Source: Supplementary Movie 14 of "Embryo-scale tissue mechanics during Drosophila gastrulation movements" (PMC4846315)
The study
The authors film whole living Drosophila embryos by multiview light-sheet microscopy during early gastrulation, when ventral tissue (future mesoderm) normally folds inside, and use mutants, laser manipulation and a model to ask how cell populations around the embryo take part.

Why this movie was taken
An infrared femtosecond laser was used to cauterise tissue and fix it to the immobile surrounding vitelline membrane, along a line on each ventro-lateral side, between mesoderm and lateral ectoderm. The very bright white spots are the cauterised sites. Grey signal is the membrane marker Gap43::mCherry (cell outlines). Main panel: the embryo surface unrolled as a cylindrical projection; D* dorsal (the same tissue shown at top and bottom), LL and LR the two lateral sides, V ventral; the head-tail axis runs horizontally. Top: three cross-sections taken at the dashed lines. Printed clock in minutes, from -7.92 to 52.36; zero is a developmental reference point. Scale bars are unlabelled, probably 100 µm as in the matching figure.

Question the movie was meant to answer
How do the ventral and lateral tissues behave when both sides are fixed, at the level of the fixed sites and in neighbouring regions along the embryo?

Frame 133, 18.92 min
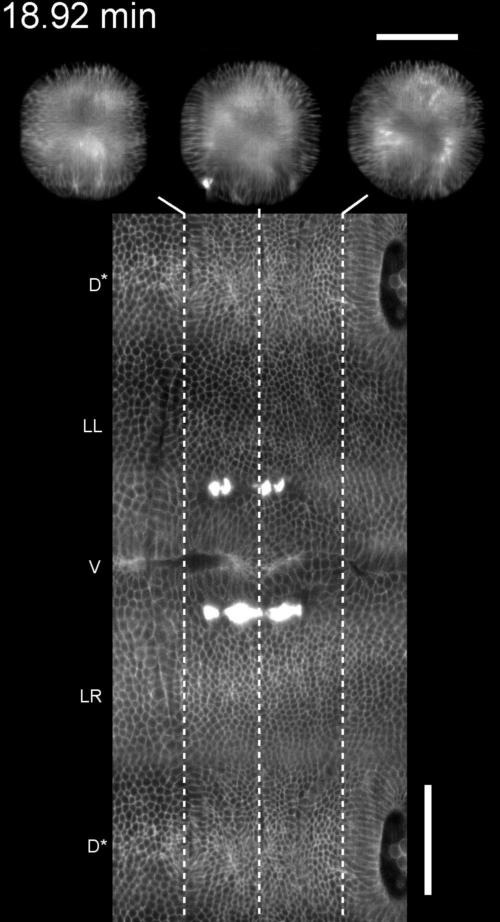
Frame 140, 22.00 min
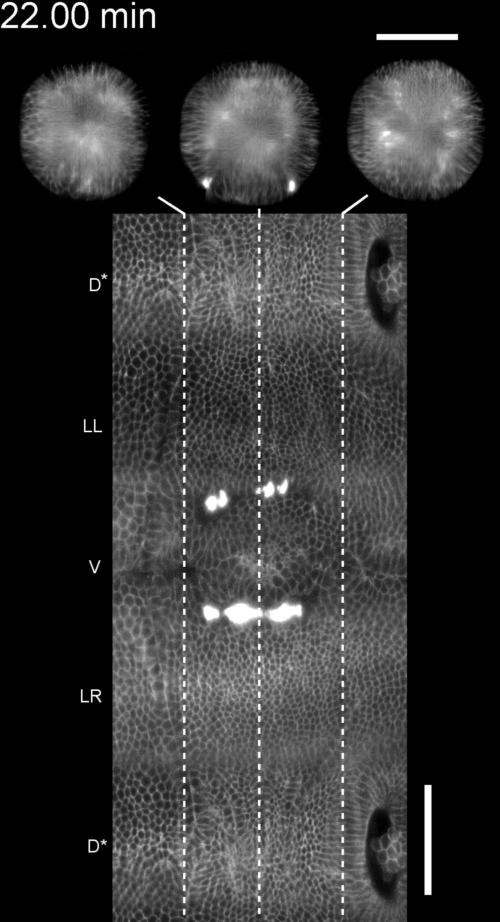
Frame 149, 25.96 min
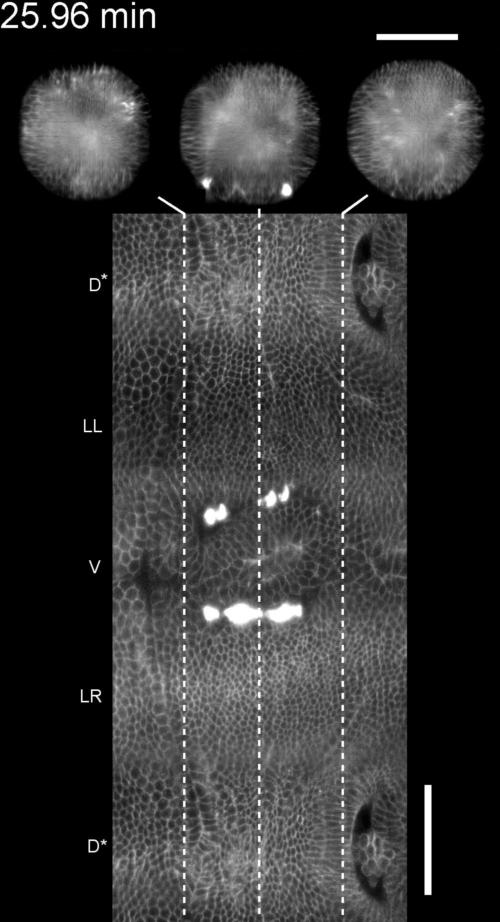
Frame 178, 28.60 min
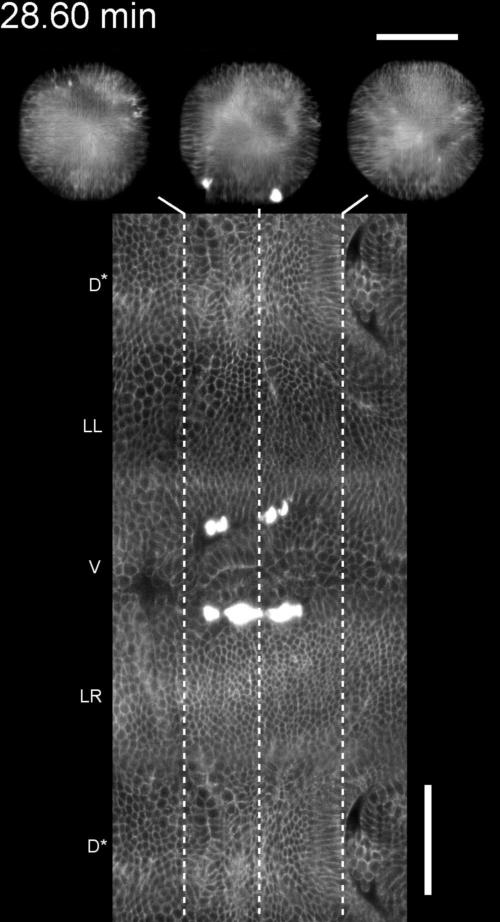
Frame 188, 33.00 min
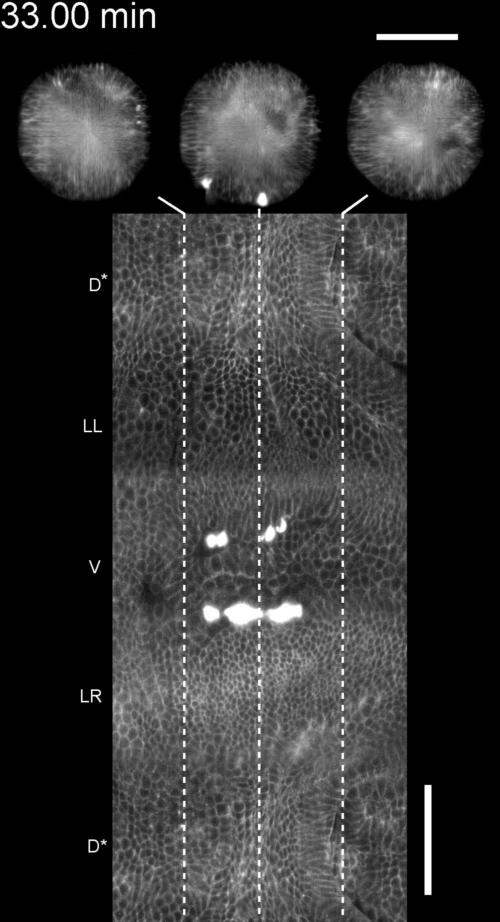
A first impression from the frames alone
Blocked mesoderm folds late, within minutes of one flank slipping, in a short furrow that moves headward. Seen: the crowded apices stay at the surface while both rows hold. The left burns then slip, and by 25.96 min the patch has become a line with a notch in the middle section; by 28.60 min the crease lies between the front burns. Unfixed neighbours had grooved about 8-10 min earlier. Inference: constricted cells can hold usable tension while the shape change is blocked and spend it when lateral tissue is released, so folding is gated by tissue supply. It was not planned, so it works as an accidental release experiment. Crowded cells go in while broad neighbours stay out, so competence may depend on how constricted each cell already was.

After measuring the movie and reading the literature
Blocked furrow folds after one anchor slips
In one fly embryo, when one of two laser-made anchors beside the future muscle tissue gave way, the tissue between them folded inward several minutes later, as the authors already reported; part of its bright, crowded centre faded and gathered again in between, for reasons this movie cannot show.

First, what cannot be tested: this is one release in one embryo, without myosin or tension, so the cause of the late fold is not established here.

What is seen: both flanks were burned onto the surrounding shell. The mesoderm between them narrowed its apices but did not fold, while its neighbours did: the rear section notched at about 15.4-15.8 min on the movie clock and the front one at about 17-18. The middle section curved at 24.6 and notched clearly at 25.1-26.4. The late fold after a slipping flank is real and is not made by the freeze frames.

The release is less clean than the first reader thought. The left burns crept about 9 px before they slid. The front pair sped up from about 17-18 min, as the front neighbour's furrow opened. The rear pair, at the section with the notch, ran only once the notch was forming. The front slip could have permitted the fold, and the fold could have helped pull off the rear pair.

The idea that constricted cells hold tension and spend it is not shown. In the rear half the crowded line faded between 17.6 and 22 min and then tightened; 12 of 12 crowded tracked points dimmed, and their mean largely recovered. Several measurements caution against calling this relaxation: tracked area shrank by 10%, uncrowded points dipped slightly, crowded front points did not recover, bright points were preselected, and the brightest spot in the whole field never faded.

Competence by earlier constriction is mixed. All 14 tracked points in the late bright patch had been brighter than the field median before, but only 6 of 12 crowded rear points and 2 of 10 front ones ended there. No cell was followed inward. The headward shift is small, reverses, and is partly tissue flow.

Controls fit dependence on side tissue: the one held bilateral embryo forms no furrow to 40 min, and three others with freer flanks fold. Its anchors are more lateral, so it is not an exact match.

The source paper reports the central finding, left detachment after 20 min followed by a delayed invagination, and plots it in Fig. 4i,j. Its Methods and a supplementary caption say that deeper burns hold only transiently, so the release was anticipated. Later papers show a pause and then folding after ectoderm disruption, and relaxation and then late folding after myosin inhibition. What is left is a small, unexplained regional fading and regathering, seen once.

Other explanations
1. The fold helps tear the anchor off, or both follow a pull from neighbouring furrows (about 0.35 as a contributor; not exclusive of the main reading). For: front burns speed up at 17-18 min as the front furrow opens; rear burns run only after about 25 min, with the notch. Against: the front slip precedes the notch by about 6 min. Untested.
2. The late crease is mainly passive squeezing by the incoming left sheet (about 0.3). For: crowding returns as the gap closes. Against: rear tracked area falls only 10% and then 3%. No myosin channel, so untested.
3. The anchored stretch was only slow and would have folded anyway (about 0.1-0.15). Against: Movie 15 never folds, but it is one embryo with more lateral anchors.
4. The fading is a depth or focus effect, or partly selection of bright points (about 0.45 for the fading only). For: no areal expansion, a slight dip in uncrowded points, persistent whole-field peak. Against: rear points rebound (1.15 to 1.40), and outlines become resolvable at 21-22 min by eye.
5. Freeze frames or display scaling make the event (under 0.02): only distinct frames were used.

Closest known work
Nearest: PMC4846315 (source, opened): the same embryo and event, reported as delayed invagination after detachment. Left as new: only the regional fading and regathering of the patch and the front-then-rear slip, both n=1.
PMC9081377 (passages opened): lateral ectoderm disrupted without anchoring gives a pause after constriction (4.7 min in controls, 22.9 min in ablated), with invagination in five of seven embryos. Same: constricted mesoderm waits, then folds. Differs: no anchor release.
PMC8896829 (passages opened): early myosin inhibition relaxes apices; five of eight embryos invaginate late, with partial myosin return. Same: relaxation, recovery, late fold. Differs: optogenetic cause.
PMC9187723 (passages opened): buckling furrow that propagates along the embryo; laser anchors redirect it. Differs: no release test in the passages read.
PMC5693868 (abstract only): ectoderm contractility and furrow maintenance.

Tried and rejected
Watershed cell areas were too noisy in the crowded band, so widening of single apices is untested. The first ridge map was contaminated by burns and dashed lines; replaced by a masked version. Seeds at x=330 stuck to the dashed line and were dropped. The fixed-window fading could have been tissue drifting through, so tracked points were used. The whole-field peak did not fade, so the fading is regional.

